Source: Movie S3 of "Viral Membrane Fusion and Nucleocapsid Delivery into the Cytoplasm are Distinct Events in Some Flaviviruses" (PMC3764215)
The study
The authors follow virions and virus-like particles of two flaviviruses, yellow fever virus and Japanese encephalitis virus, as they enter cultured cells, using live imaging, liposome fusion, RNA delivery and infectivity assays, with and without drugs that disturb the endocytic pathway.

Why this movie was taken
It is the wortmannin condition of the live imaging. Wortmannin inhibits PI(3) kinase, which is needed for endocytic trafficking. Live Vero cells were pretreated for 1 h (60 nM in the text, 0.1 µM in the methods), then given Japanese encephalitis virus-like particles, which stayed in the medium during filming. Red: rhodamine C18 (R18), a lipid dye loaded into the particle envelope at self-quenching concentration; it brightens when diluted into another membrane and fades below detection when diluted much further. Blue: Hoechst, nuclei. Single panel, confocal slice of 4 µm, 37°C, one frame every 10 s; 121 frames, so about 20 min. No clock or scale bar is visible in the frames supplied; the delay between particle addition and the first frame is not stated.

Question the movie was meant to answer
Does the red R18 signal change over time in wortmannin-treated cells, and if so when, where and how?

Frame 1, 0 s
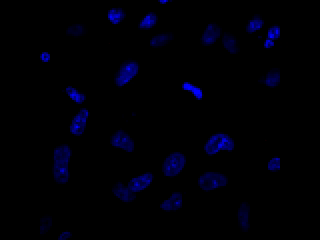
The system is a layer of Vero cells meeting Japanese encephalitis virus-like particles. In other work, flavivirus particles bind the cell surface and are taken up, mostly by clathrin-mediated endocytosis. As endosomes acidify, the envelope protein E rearranges into trimers that drive its fusion loop into the endosomal membrane and merge it with the viral envelope. Merging would let quenched R18 spread and brighten; further spread into a much larger membrane would make it fade. PI(3) kinase supplies the PI(3)P that recruits the proteins maturing early endosomes and sorting membrane into intraluminal vesicles. With wortmannin blocking it, the movie asks whether particles still reach a place where they can fuse, and whether the dye then disperses.

At the start, the cells show essentially no R18 dequenching: beyond one speck at the detection limit, only Hoechst-stained DNA is visible. Particles may be present but dark, so this cannot tell unbound from bound or internalised ones. Most nuclei are oval interphase nuclei with brighter chromatin foci, so the layer looks largely intact after pretreatment. One compact, intensely stained bar is probably a metaphase plate, and a few small nuclei may be condensed. Cell borders and endosomes are unlabelled, so nuclei are the only landmarks.

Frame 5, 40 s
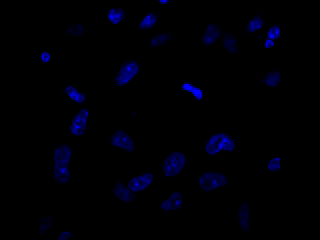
The cells show no sustained R18 dequenching over these 40 s: any speck is single-frame and at the detection limit, and none persists or grows. So the dye has not visibly spread from particle envelopes into cell membranes, either by fusion or by lipid leaking on contact. That is a useful baseline, but it says little about wortmannin. A particle must bind, be internalised and reach an acidic compartment before E can drive fusion, which in other work on flaviviruses commonly takes minutes, and we do not know how long these particles have been on the cells.

The nuclei keep their shape, position and chromatin foci, so the cells stay put and show no acute change. The probable metaphase plate remains a single compact bar with no sign of chromatids separating; metaphase normally lasts many minutes, so this short hold does not indicate an arrest.

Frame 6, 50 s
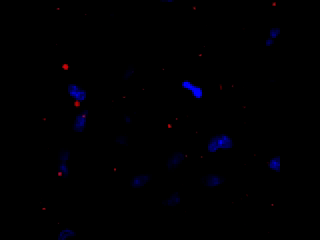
R18 puncta are now detectable across the layer, but their sudden arrival is probably not a wave of fusion. In the same 10 s most interphase nuclei dim and shrink in outline or vanish, while the probable metaphase plate stays bright. The confocal slice has most likely shifted to another height, cutting only the edges of flat nuclei; a rounded mitotic cell would keep its chromosomes in view. Particle addition at this moment could also jolt the focus, but the frames cannot show that.

This weakens the earlier baseline: R18-bright particles may already have been present outside the earlier slice.

Most puncta are small and scattered between nuclei, with a few larger, brighter ones, two of them near a nucleus. These could be particle clumps, partly dequenched particles on the surface, or fused endosomes; without membrane or endosome markers, position cannot decide. Whether individual puncta now brighten or fade will be the real test under wortmannin.

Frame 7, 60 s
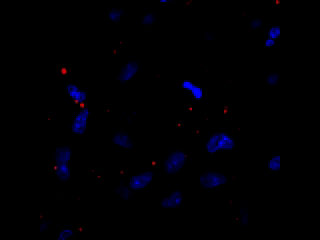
Most R18 puncta are probably particles or clumps that are still suspended or loosely attached, not fused endosomes. Nuclei barely move in these 10 s, yet few small puncta can be matched to their earlier positions. Even the probable survivors, such as the large one at the left and those beside nearby nuclei, have shifted by a fair fraction of a nuclear width. Motors can carry endosomes that far, but such widespread displacement fits diffusion or flow in the medium better. If so, some R18 signal is visible without fusion, from incomplete quenching or many particles clumped together, and a red spot alone does not report fusion.

The interphase nuclei have largely returned to view, so focus is recovering, while the puncta remain. This corrects my earlier emphasis on a focus shift: new particles probably arrived around 50 s, perhaps by addition that also jolted the focus. No punctum shows a traceable rise or fade, so wortmannin's effect remains untested.

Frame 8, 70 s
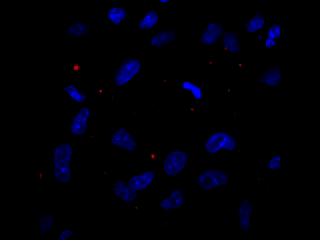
The layer still shows no R18 change that can be read as fusion. Instead, the particles seem to be mixing past the cells. The interphase nuclei are now sharply back in the slice, chromatin foci included, yet R18 puncta remain where the early frames had almost none. That supports the idea that particles arrived around 50 s, since refocusing alone should have restored the dark baseline.

Puncta are fewer and mostly dimmer than 10 s ago, and most cannot be matched. The pair between two neighbouring nuclei has gone, and the largest clump, if it is the same one, has moved by about half a nuclear length. Dye dilution after fusion could dim a spot, but it would not displace so many at once. Particles drifting away, or lying above the slice as it returned to the nuclei, explain the loss better. One punctum beside the probable metaphase plate stays nearly in place while dimming, possibly a bound particle, but two frames cannot separate fading from defocus or replacement.

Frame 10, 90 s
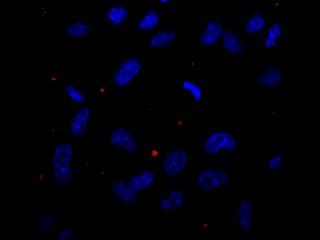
Most R18 puncta still behave as particles moving in the medium past the cells, not as dye entering them. The largest clump, if it is one object throughout, travels about half a nuclear length in each 10 s step while neighbouring nuclei stay put. Its two steps from 70 to 90 s point the same way, but the step before went in the opposite direction, and other puncta show no shared heading. Such reversals fit free diffusion better than steady flow. Its shrinkage by 90 s could simply be drift out of the slice. The punctum beside the probable metaphase plate, which I called possibly bound, has left that spot, so it was not stably attached there.

A few puncta now look held. One at the left edge barely moves, and one between nuclei in the lower centre stays within a small area, dims slightly, then becomes brighter and larger at 90 s. It is the best candidate so far for a bound or internalised particle, but one frame of brightening could equally be better focus or another particle joining. Wortmannin's effect on fusion remains open. The chromosomes of the probable metaphase cell stay in one bar.

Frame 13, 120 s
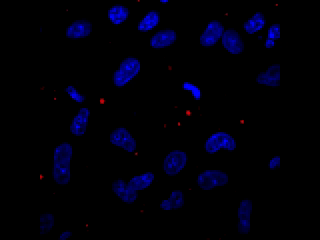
A few R18-labelled particles now seem attached to the layer while most keep drifting past it. The clearest is a punctum below the probable metaphase cell: from 90 to 120 s it stays within a small fraction of a nuclear width, flares at 100 s, then dims and shrinks. Two others, at the left and upper right edges, also hold their place, the left one somewhat brighter by 120 s. A particle that dequenched and then lost dye to a larger membrane could give that rise and fall, but so could particles joining and leaving, or focus drift, since nearby nuclei also sharpen slightly. It is a candidate, not evidence of fusion under wortmannin.

The earlier lower-centre candidate was misleading: it vanished within 10 s of brightening, most likely by leaving the slice. Larger clumps near the metaphase cell appear at 110 s and keep moving, so particles are still arriving. The chromosome bar remains unseparated.

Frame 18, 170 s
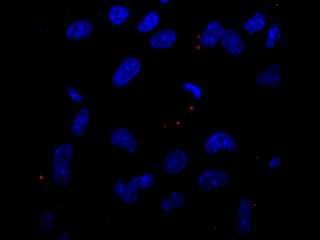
Particles are accumulating on the layer while the drifting population thins. From 120 to 170 s the large clumps between nuclei move on or vanish within a frame or two, but a small set of R18 puncta stays put: one at the left edge, a fainter one at the upper right, and a cluster below the probable metaphase cell. One member of that cluster appears to have joined recently: clumps there shift between frames until 140 s, then one holds its place from 150 s, dimming slightly. Binding to the cell surface probably explains this, though stationary endosomes or attachment to exposed glass would look similar.

The candidate I flagged at 120 s now looks weaker as a fusion event, because its signal stays roughly steady instead of continuing to fade. The left-edge punctum also neither flares nor disperses. Fifty seconds is too short to credit wortmannin. The pair beside an upper-right nucleus cannot yet be called bound. The chromosome bar remains unseparated.

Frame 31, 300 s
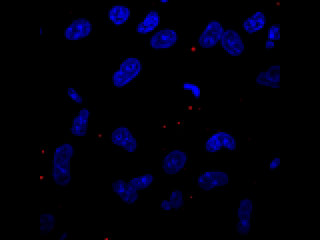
The R18 particles that settled on the layer are being held, but one of them has lost much of its signal. The left-edge and upper-right puncta and the four below the probable metaphase cell keep their places from 170 to 300 s. Within that group, the punctum that flared at 100 s stays steady until about 260 s, then drops by roughly 40% by about 300 s, while its neighbours hold their brightness and the nuclei stay in focus. Dye dilution could do this, but so could part of a clump breaking away or the particle sinking out of the slice. There was no rise just before the drop, so it is not the clear dequench-then-disperse sequence. Surface binding or arrested endosomes could explain the steady ones, as could unfused clumps that are simply bright.

The pair beside the upper-right nucleus was not bound: both have gone by 180 s. A single bright punctum appears near that place at 190 s, already at full intensity, shifts briefly, and stays nearly fixed from about 210 s. A new clump landing and becoming tethered explains this better than dequenching of the earlier pair.

Other puncta still appear and vanish between frames, so particles keep arriving. The chromosome bar remains unseparated at five minutes, still within a normal metaphase.

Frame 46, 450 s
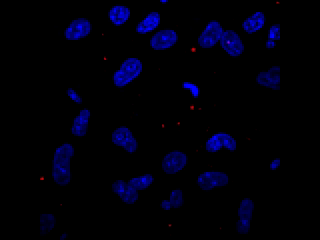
The layer keeps holding its bound R18 particles and has probably captured more, while individual signals change slowly and in opposite directions. A punctum appears faintly over the right-hand nucleus of the touching upper-right pair at about 370 s, roughly triples in 30 s, and stays there through 450 s, which drifting particles do not do. It probably sits on the cell surface or in the thin cytoplasm above or below the nucleus, since a 4 µm slice would superimpose them. That early rise could be partial dequenching or a bound particle settling into focus. A fainter one holds near the upper-left nucleus from about 360 s.

Among the older group, the largest punctum, below the chromosome bar, has brightened by about a fifth since 300 s, while the one that dropped around 300 s stays at about half its earlier level and a third is steady. A focus change should have moved them together, so these are probably changes at each site, by dye dilution or by clumps gaining and losing particles. The largest shifts only about a tenth of a nuclear length, which fits a tethered particle or a confined endosome. None goes through a clear rise and fade, which is compatible with wortmannin stalling dye spread, but unfused bound clumps fit too. Other clumps still pass through, and the chromosome bar remains unseparated.

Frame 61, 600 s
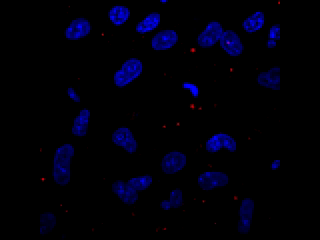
The layer is collecting more R18-labelled particles, and several sites are gaining signal in place. New puncta stay once they arrive: one between the left-edge punctum and its neighbouring nucleus's upper end from about 500 s, one below the touching upper-right pair from 510–520 s, and one beside the long lower-right nucleus from 550 s. Diffusing particles meeting the surface and binding probably explain this steady gain, while others still drift through.

The small punctum near the upper-left nucleus, held since about 360 s, brightens about threefold between 440 and 490 s, then stays bright to 600 s. Partial dequenching would look like this, but so would a bound particle settling into better focus or gaining a partner. No fade follows, so extensive dye dilution is not seen.

Two older puncta below the metaphase cell also gain: the largest rises by about a fifth, and the one that had halved begins to recover from about 560 s. That recovery makes its earlier drop a poor sign of irreversible dye dilution. Signal that is kept or slowly gained strengthens the case for limited dye dispersal under wortmannin, but still cannot separate blocked trafficking from particles that never fused. The chromosome bar remains unseparated at ten minutes, too short to infer arrest.

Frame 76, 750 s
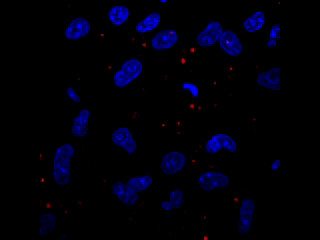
The layer gains several held R18 puncta over these 150 s, and some already there brighten slowly in place without dispersing their dye. By 620 s a large punctum sits next to the bright one that settled beside the upper-right pair around 200 s, already close to full brightness. It then stays put without fading. A smaller one holds over the nucleus to the left of that pair, and another, first seen at that nucleus's edge, stays just outside it from 650 s. Bright clumps landing and becoming tethered probably explain these sudden arrivals best, although rapid dequenching between frames could also make a punctum appear suddenly.

A slower process runs beside this capture. One punctum to the right of the group below the chromosome bar more than doubles from a barely visible start, and the one near the upper-left nucleus gains about a third, while other held puncta stay level. Gradual dequenching in a closed compartment would do this, as would particles collecting one by one in the same endosome or surface site.

The punctum at the upper-right edge dims by 750 s, but it has crept to the border of the imaged field, so part of it may simply be out of view. Retention with slow local gain still fits stalled dye spread under wortmannin or unfused clumps that accumulate. The chromosome bar remains unseparated at 12.5 min.

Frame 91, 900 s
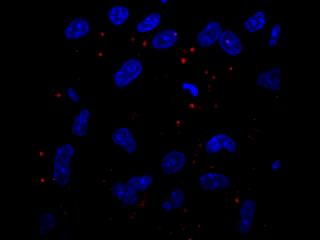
R18 now builds up close to some nuclei, while a few long-held puncta drop out. Beside the lower-centre nuclei, faint irregular patches grow in place, and red signal in that area roughly triples between 750 and 900 s. Perinuclear clustering suggests particles or dye collecting in endosomes; in dengue-infected cells, fused lipid dye also gathers mostly near the nucleus (PMC2951369). Here no endosome marker confirms it, and collection of unfused particles would look similar. Some single puncta brighten too: the one that had halved below the metaphase cell now exceeds its earlier steady level, and the one by the left nucleus's upper end more than doubles.

One of the group below the probable metaphase cell stays steady, then vanishes between 870 and 880 s. Detachment or movement out of the slice fits that abrupt loss at least as well as fusion and wide dye dilution, since no flare precedes it. The upper-right edge punctum is no longer seen, having reached the border of the field.

New particles settle: one at the lower end of the long left nucleus from about 760 s, a bright clump below the upper-left nucleus from 880 s, and a few between the chromosome bar and the touching upper-right pair. A punctum over the nucleus left of that pair slides gradually to its edge, by slow endosome transport or surface movement. The chromosome bar remains unseparated at 15 min.

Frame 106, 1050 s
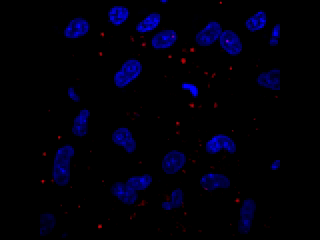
The cells keep concentrating R18 beside the lower-centre nuclei, and no bound punctum shows a rise then fade. The irregular patches there continue to grow in place, widening into small clusters that hug the nuclear outline, and two puncta next to them climb several-fold from faint starts. A gradual gain at fixed perinuclear sites fits particles or dye being delivered to, and kept in, a confined compartment. Whether the particles there have fused is not shown: added particles and slow dequenching would both raise the signal.

The large puncta around the chromosome bar and the touching pair keep their places with only flicker. A bright clump near the lower-left nucleus, present from 940 s, then barely shifts, and smaller puncta settle below the chromosome-bar group from 950 s and at a lower-right nucleus's edge from 980 s. Binding from the medium probably explains these sudden arrivals, though rapid dequenching between frames could look similar.

The punctum I described sliding to the edge of the nucleus left of the pair turns back inward after 1000 s, so it now looks more like confined movement than directed transport. The dropouts at 900 s have not become a general loss, which fits limited dye dispersal under wortmannin but also particles that never fused. The chromosome bar remains unseparated at 17.5 min, a longish hold but not proof of arrest.

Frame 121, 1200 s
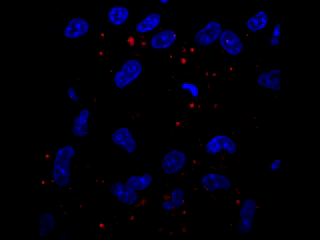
The layer ends the movie still holding most of its R18 particles and still gaining signal, with no general fade. The patches beside the lower-centre nuclei brighten further, by well over half since 1050 s, as compact clusters at the nuclear edges. They may be endosomes loading with particles or dye, though nothing here identifies them.

A few puncta do dim: one just below the nucleus left of the touching pair, at its brightest near 1060 s, loses about 40% by the end, and the left-edge one weakens too, while bright neighbours stay level. Dye dilution is possible, but slow movement out of the slice or particles leaving a clump fit as well. One site in the upper left, a faint punctum until 1190 s, becomes a much larger bright spot only at 1200 s. A drifting clump landing on or crossing the site fits its sudden size at least as well as rapid dequenching, and no later frame shows whether the dye disperses. The punctum at the nucleus left of the touching pair returns to the nuclear edge by 1080 s and stays, supporting confined movement.

Over 20 min, wortmannin-treated cells thus keep R18 in discrete spots and clusters, without a clear rise-then-fade and without a glow spreading through cell membranes. This fits dye dispersal that is limited, but without an endosome marker it cannot separate stalled trafficking from unfused particles. The chromosome bar remains unseparated, suggesting prolonged metaphase but not proving arrest.

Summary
In other work, flavivirus particles bind cells, are taken up, and fuse with endosomal membrane once acid rearranges the E protein; for dengue this took 12.5 min on average (PMC2592694). Wortmannin blocks the PI(3) kinase activity that supports endosome maturation. Here, Vero cells showed almost no R18 until 40 s. Puncta appeared abruptly at 50 s and mostly moved past the cells in changing directions, so particles were probably arriving in the medium rather than fusing. By 120–170 s a few puncta stayed in place, including the left-edge one and a group below the probable metaphase cell. Detectable puncta then rose from about 13 at 170 s to 24 at 600 s, 35 at 750 s and 55 at 1200 s. Many landed at full brightness, which reflects capture. About a third of the long-held ones instead brightened at least twofold in place over minutes, and from about 750 s irregular patches grew beside the lower-centre nuclei. A few dropped out or dimmed without a preceding rise, and no general loss followed.

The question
Partly answered. R18 does change: it is almost absent at 0 s, present as mobile spots at 50–70 s, then increasingly as held puncta and, late, as perinuclear patches. Of 39 puncta held for at least 200 s, 13 at least doubled and 3 lost more than half their peak, but none did both. One punctum below the metaphase cell halved around 300 s and later recovered, so its dimming was not irreversible dilution.

The clearest difference from the paper's other movies is dye spread. In untreated cells (Movie S1) dim R18 covered roughly 28% of the field by 1200 s, and with nocodazole (Movie S2) about 35% by 970 s; here it covers under 1%. That supports limited dye dispersal under wortmannin. These are single fields with unknown dose and display settings. The spread in S1 begins within a minute of particles appearing, so some of it may not be endosomal fusion. Individual puncta in S1 did not show a rise then fade by the same measure either, so its absence here is weak evidence. Retained dye after fusion, stalled trafficking and unfused accumulating particles all remain possible.

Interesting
1. The probable metaphase cell keeps one chromosome bar for all 20 min. This could be normal metaphase, or delay through an off-target kinase; in other work wortmannin also inhibits Polo-like kinase 1. Confidence is high for no separation, low for drug delay. Time many divisions with and without wortmannin, and with a selective Vps34 inhibitor.

2. Irregular R18 patches beside lower-centre nuclei strengthen about sevenfold in summed signal between 750 and 1200 s. They may be particles collecting in endosomes, dequenched dye kept in a closed compartment, or surface particles. Confidence is high for the increase, low for identity. Image Rab5 or Rab7, strip surface particles, and repeat with fusion-defective E.

3. A small, ring-like Hoechst body at the left, present through 40 s, is gone at 50 s, when puncta first appear, and does not return as other nuclei refocus. A loosely attached dying cell may have been washed away by particle addition. Confidence is moderate for the loss, low for the cause. Use a death marker, mock addition and z-stacks.

